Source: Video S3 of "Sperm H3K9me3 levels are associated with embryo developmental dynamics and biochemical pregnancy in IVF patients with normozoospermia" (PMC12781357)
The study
The authors measure the histone mark H3K9me3 relative to total histone H3 in surplus sperm from normozoospermic men in couples having IVF, and compare it with time-lapse records of the resulting embryos and with pregnancy outcome.

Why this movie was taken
It is one of four example videos, one for each category used to score nucleolar precursor bodies (NPBs), structures inside the pronuclei of the zygote. One human zygote with two pronuclei, fertilised by routine IVF, is filmed in a time-lapse incubator (EmbryoScope, 36.8 °C, 7% oxygen). The image is greyscale and no fluorescent marker is used. There is a single panel, labelled Well 5. The printed clock runs from 20.8 to 24.7 h; its zero point is not stated. The paper gives one image set every 15 min in seven focal planes, but 24 frames over this span suggest about 10 min per frame. No scale bar; the sperm H3K9me3 group of this zygote is not given.

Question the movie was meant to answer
Where do the NPBs lie within the pronuclei relative to the junction between them, and does their arrangement change with time?

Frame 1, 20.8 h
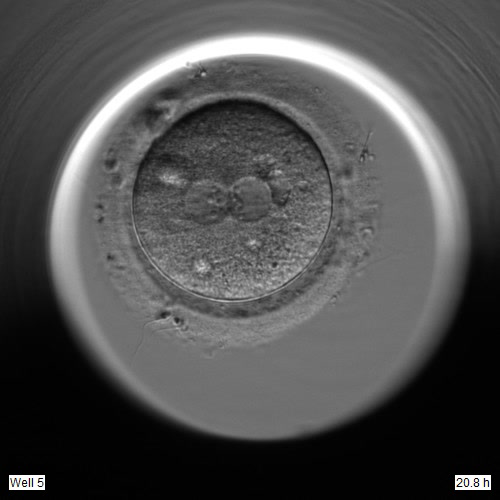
This is a human zygote between fertilisation and first cleavage, with the maternal and paternal genomes still in separate pronuclei. The two envelopes meet near the middle of the granular cytoplasm. Sperm with visible tails remain at the surrounding zona pellucida, as expected after routine IVF. From other work, the sperm-derived centrosome organises microtubules along which dynein draws the pronuclei together. NPBs are dense, largely transcriptionally silent forerunners of nucleoli, and heterochromatin, including centromeric regions, gathers around them (PMC9853468). In human and bovine zygotes, NPBs and chromatin cluster where the pronuclei face each other, which helps bring both chromosome sets together at the first mitosis; poor clustering may contribute to segregation errors (PMC9643329). In bovine zygotes each genome first builds its own spindle and the two then align (PMC8563290). Sperm H3K9me3 is of interest because inherited heterochromatin could influence this organisation, but one zygote of unknown H3K9me3 group cannot test that.

The zygote is already polarised at 20.8 h: both pronuclei hold several small, rounded NPBs in the half facing the partner, while their far halves look nearly empty. The polarity is not equally tight. One pronucleus has its NPBs crowded and faint beside the junction; the other shows them more clearly but spread through the facing half, with one of the clearest close to the pronuclear centre. Both envelopes appear intact, so breakdown has not begun. Which pronucleus is paternal cannot be told. The open question is whether this clustering holds, tightens or disperses.

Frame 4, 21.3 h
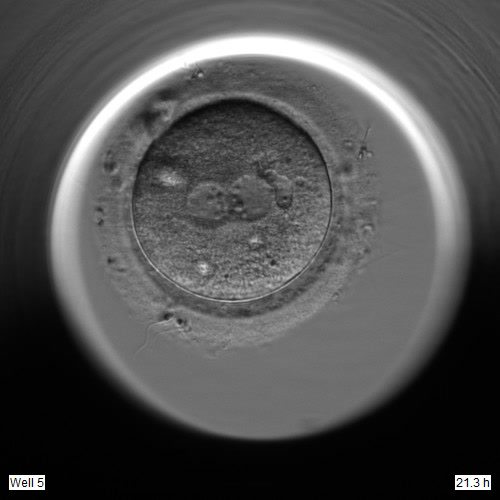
The zygote keeps its two genomes polarised toward each other for this half hour. The pronuclei stay pressed together with both envelopes intact, and their NPBs remain on the facing sides while the far sides stay almost empty. Individual NPBs shift slightly, and those of the pronucleus with the fainter set now stand out better beside the junction. NPB movement or a small rotation of the pronucleus through the focal plane could explain this, so it is not evidence of tighter clustering. Persistence suggests that the NPBs and their associated chromatin are held near the interface, probably by links across the envelope to microtubules and dynein, which this movie cannot show.

Beyond that pronucleus, on the side away from its partner, the cytoplasm contains a smooth-edged, rounded compartment with a dark body, now more sharply outlined. It may be a vacuole or organelle cluster; a small extra nucleus cannot be excluded from one focal plane.

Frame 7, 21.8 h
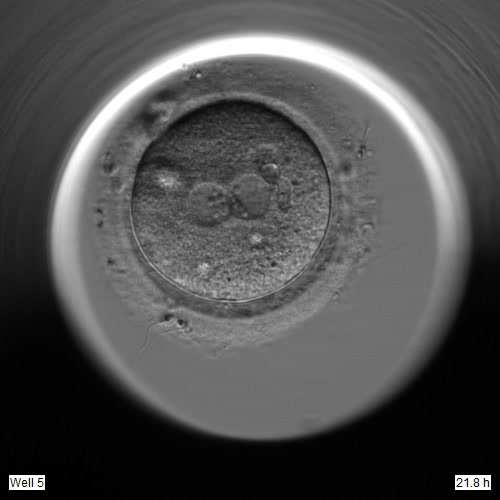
The zygote keeps its NPBs gathered toward the partner genome, but the two pronuclei hold them differently. In the pronucleus nearer the changing cytoplasmic compartment, the NPBs form a short row strung across the facing half, from one end of the junction round toward the pronuclear rim. The bodies at the two ends of this row were already in place at 21.3 h and have hardly moved, so the row is a holding pattern and not a new alignment. In its partner, several NPBs form a looser group across the facing half, one of them still near the pronuclear centre. NPBs jitter without any steady approach to the interface, so they look confined to one region, probably by chromatin tethered near the envelope. Focal depth could also alter their apparent spacing. Both envelopes remain distinct.

The cytoplasm is less static. The smooth compartment progressively loses its sharp outline and dark body, while a rounded, refractile vesicle becomes clear between it and the adjacent pronucleus. This makes a stable extra nucleus less likely and favours a vacuole or membrane compartment changing shape or moving through focus; fusion or budding cannot be established.

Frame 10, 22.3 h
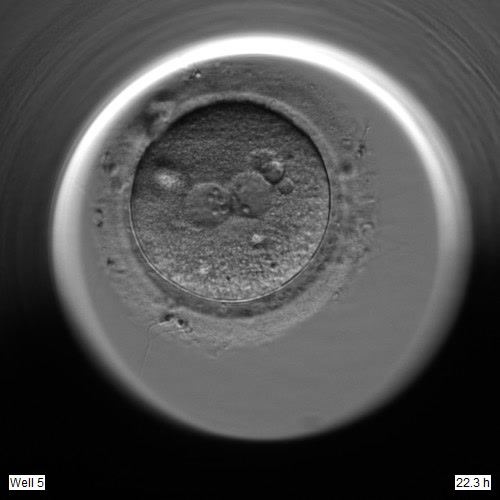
The zygote still keeps its NPBs in the facing halves of the two pronuclei, and several individual bodies hold their places. In the pronucleus beside the vesicles, the row seen at 21.8 h persists as the same bodies, although they differ in clarity. By 22.3 h the one near the rim is the clearest, while the one at the opposite end of the row and those beside the junction are fainter. Changing contrast here probably means small shifts in depth, not NPBs leaving the row. The end body near the junction also edges inward, from about 0.65 to 0.5 of a pronuclear radius from the centre, a first slight loosening. The partner keeps its cluster of several NPBs, and its two clearest bodies barely move. This fits NPBs held by tethered chromatin that allows slow drift, though a small tilt of the pronucleus could give the same shift. Both envelopes persist, so the genomes remain separate.

The refractile vesicle now looks larger and abuts the pronucleus, with a smaller rounded one beside it. Vacuole swelling, fusion or movement into focus could each explain this; neither shows NPBs that would mark it as an extra pronucleus.

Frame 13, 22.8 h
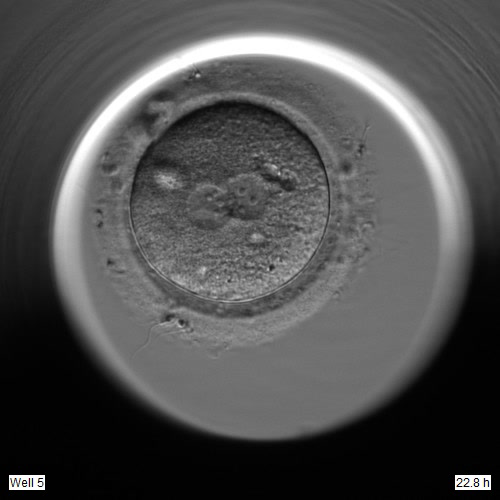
The zygote's NPB clustering loosens in the pronucleus beside the vesicles, partly by slow drift and partly by a sudden appearance. The NPB that began at one end of the row has moved inward steadily, from about half a pronuclear radius from the centre at 22.3 h to about a quarter at 22.8 h, while the body near the rim keeps its place. Drift of this size is ordinary: NPBs in other human zygotes migrate at roughly 4 µm/h (PMC9853468). A second clear NPB shows at 22.8 h on the far side of the centre, where none was visible 10 min earlier. To come from the junction it would have crossed almost a whole pronuclear radius in that time, so it more probably came into focus from another depth. The confinement near the interface is therefore looser than it looked, although a tilt of the pronucleus could account for both changes. The partner keeps its two clearest NPBs almost where they were, with the others fainter and probably out of focus.

Both pronuclei remain outlined, so envelope breakdown is not evident. The neighbouring vesicles progressively lose their rounded outlines, leaving an irregular, refractile cleft. This favours changing membrane compartments or vacuoles moving through focus over an extra pronucleus; collapse is possible but unproven.

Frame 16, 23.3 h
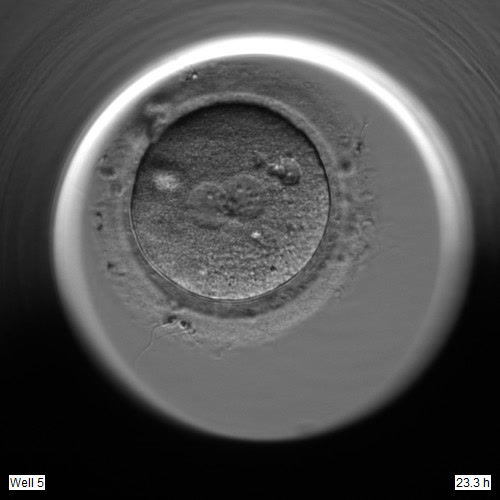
The zygote now keeps its NPBs in a broad zone around the junction instead of a tight line, while the two pronuclei overlap more in projection. Their centres lay almost exactly two pronuclear radii apart at 20.8 h, just touching; by 23.1–23.3 h they are about 1.75 radii apart. The pronuclei may be pressing more tightly together, or the pair may have tilted in depth, which would also bring other NPBs into focus. In the pronucleus beside the vesicles, the two NPBs that lay deep inside at 22.8 h are joined by several smaller, darker ones. By 23.3 h these are spread from the facing side to the upper interior, too many and too similar to match with the earlier bodies. The partner holds one clear NPB set back from the junction, the same one seen since 20.8 h, and fainter ones nearer it. This resembles loosely tethered chromatin with a bias toward the interface. Dark granules at the lower junction could be NPBs or organelles gathered between the envelopes, which remain outlined.

The irregular cleft becomes dumbbell-shaped, then a rounded compartment with refractile contents, farther from the pronucleus. Permanent collapse is therefore unlikely; a deformable vacuole or membrane compartment, possibly moving through focus, fits better.

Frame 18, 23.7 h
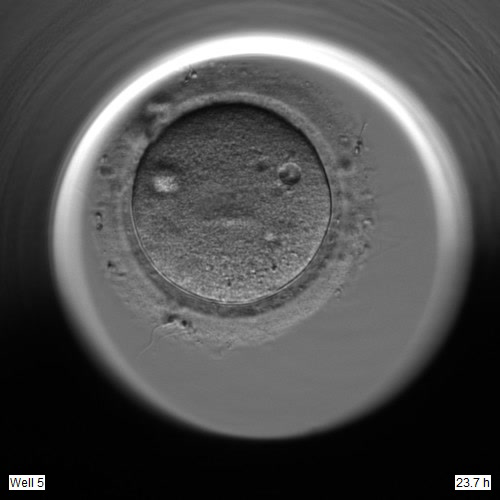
The zygote enters its first mitosis: both pronuclear envelopes break down between 23.4 and 23.7 h, ending the period in which the NPBs can be scored. By 23.4 h the pronucleus beside the vesicle has lost most of its distinct NPBs, while its partner keeps one or two clear ones set back from the junction. Both outlines are still present. By 23.7 h outlines and NPBs have gone together, leaving a smoother central area in the granular cytoplasm. The nearby vesicle stays sharp, so focus alone is an unlikely explanation.

From other work, CDK1–cyclin B drives lamina and nuclear pore disassembly, and NPBs dissolve as chromosomes condense. The earlier fading of NPBs may mark this prophase stage, though depth could contribute. The smooth area is probably where chromosomes and the forming spindle lie, but neither is resolved. The last visible NPBs were not tightly aligned at the junction.

The rounded vesicle outlasts both pronuclei, further supporting a vacuole or membrane compartment rather than an extra pronucleus.

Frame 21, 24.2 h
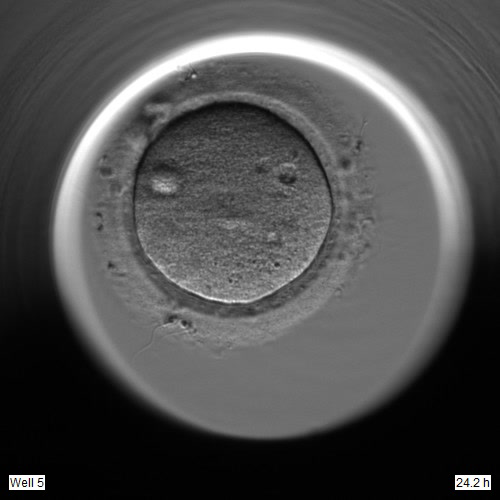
The zygote stays in its first mitosis as a single cell with no cleavage furrow, but its surface changes shape. Neither pronucleus nor any NPB returns over these 30 minutes, which strengthens the case for true envelope breakdown over a passing loss of focus. By 23.8–24.0 h the lower margin, until now a smooth arc, flattens on either side of a blunt corner, and the corner persists at 24.2 h. A change in cortical tension as the cell enters mitosis could do this; focus also affects how sharp the edge looks, but would not by itself bend it. Mouse zygotes, and some human zygotes with abnormal pronuclear numbers, also alternate between rounder and distorted shapes around this stage (PMC8713988). The smoother central area persists where the pronuclei were, which suggests that larger organelles still stay out of it; no spindle or chromosomes are resolved. In other human zygotes the furrow appears a median 165 min after breakdown (PMC9643329), so its absence is expected. Whether the earlier loose NPB arrangement affected the gathering of the two genomes cannot be read here.

The vesicle keeps its place but loses its smooth round outline, gradually to 24.0 h and more clearly by 24.2 h, becoming irregular with a darker lower part. That repeats its earlier shape changes and still fits a deformable vacuole, possibly shifting in depth.

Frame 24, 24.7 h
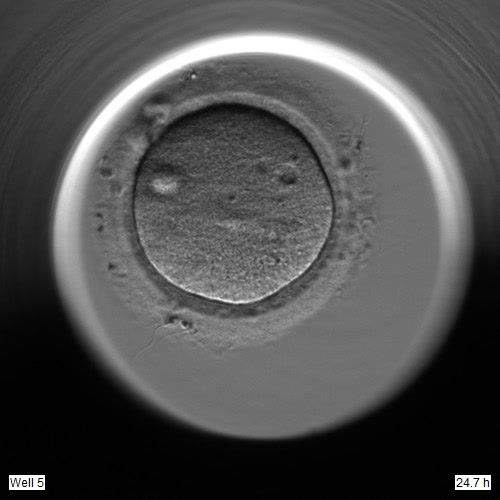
The zygote remains in first mitosis about an hour after envelope breakdown, still one cell with no furrow. Its lower margin keeps the blunt corner, so the change in surface shape is lasting. No pronucleus or NPB cluster re-forms, and the central area stays a little smoother than the cytoplasm around it. The cell is probably still assembling its spindle and aligning the two genomes, but neither is resolved, so its exact stage is unknown. One small dark body, already visible near the cell centre at 24.3 h, sharpens by 24.7 h. It is more likely an organelle or granule drifting into focus than an NPB, since no envelope surrounds it. The vacuole-like compartment persists, but its outline fades further.

For the movie's question, the NPBs were biased toward the junction from the start. In one pronucleus they loosened gradually from about 21.8 h and clearly by 22.8 h, while the partner's clearest NPBs largely held their places; no lasting tight line formed before breakdown. Focal depth and tilt limit this reading. The movie ends before cleavage, so it cannot show whether that looser arrangement affected chromosome segregation.

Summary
This human zygote keeps its parental genomes in two touching pronuclei until its first mitosis. From other work, dynein and microtubules gather chromatin and NPBs where the pronuclei face each other, which helps bring both genomes together at the first mitosis. Here the NPBs were already polarised toward the junction at 20.8 h, with the far halves nearly empty. One pronucleus held a short row across its facing half from 21.3 h, while its partner kept a looser cluster. From about 21.8 to 22.8 h an NPB at one end of the row drifted inward, from about 0.65 to a quarter of a pronuclear radius from the centre, and a second deep NPB came into view at 22.8 h. By 23.3 h NPBs were spread around a broader zone and the two pronuclei overlapped more in projection. Distinct NPBs were fewer by 23.4 h, and both envelopes and all NPBs were gone by 23.7 h, marking entry into mitosis. The cell then stayed undivided to 24.7 h, with neither spindle nor chromosomes resolved, while its lower margin became angular. A vacuole-like compartment changed shape throughout and outlasted the pronuclei.

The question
The movie answers partly. The NPBs lay mainly in the facing halves of both pronuclei, and their arrangement changed with time. The frames at 20.8 and 21.8 h show the bias clearly, including the short row in one pronucleus. A few NPBs can be followed for an hour or more: one moved steadily inward, while others in both pronuclei changed place little. The frame at 22.8 h shows NPBs deeper inside the first pronucleus, and 23.3 h shows a wider spread, so early polarity loosened and no lasting alignment formed. By 23.7 h nothing remained to score. With one focal plane, pronuclear tilt or NPBs changing depth could account for some changes, and identities in that pronucleus become unsafe after 22.8 h. Earlier assembly of the pattern, and any effect on chromosome segregation, fall outside the movie.

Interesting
First, the two pronuclei held their NPBs differently, and the one beside the vacuole rearranged more. Parental chromatin may be tethered differently, or that pronucleus may have tilted: the line joining the pronuclear centres turned by about 10 degrees by 22.6 h. The difference is visible, but its cause is uncertain. Fast three-dimensional imaging of donated research zygotes with labelled chromatin and centromeres, and parental origin identified, would test this.

Second, the vacuole-like compartment sharpened, blurred and changed outline repeatedly, near the pronucleus at first and farther away later. It may be a deformable vacuole carried by cytoplasmic flow or motors. I am fairly confident it is not a pronucleus, but less sure that it truly deforms. All seven focal planes plus a membrane dye would separate deformation from drift.

Third, the cell's lower margin became angular at 23.8–24.0 h, soon after envelope breakdown, and stayed so to 24.7 h. This could be a change in cortical tension in mitosis. The paper's class 1 example zygote also loses its smooth outline after its pronuclei vanish, whereas the class 2 example starts distorted and rounds up as its pronuclei disappear, so the direction is not fixed. I am confident of the shape change but not of its cause. Longer recording with a cortical actin label would test it.

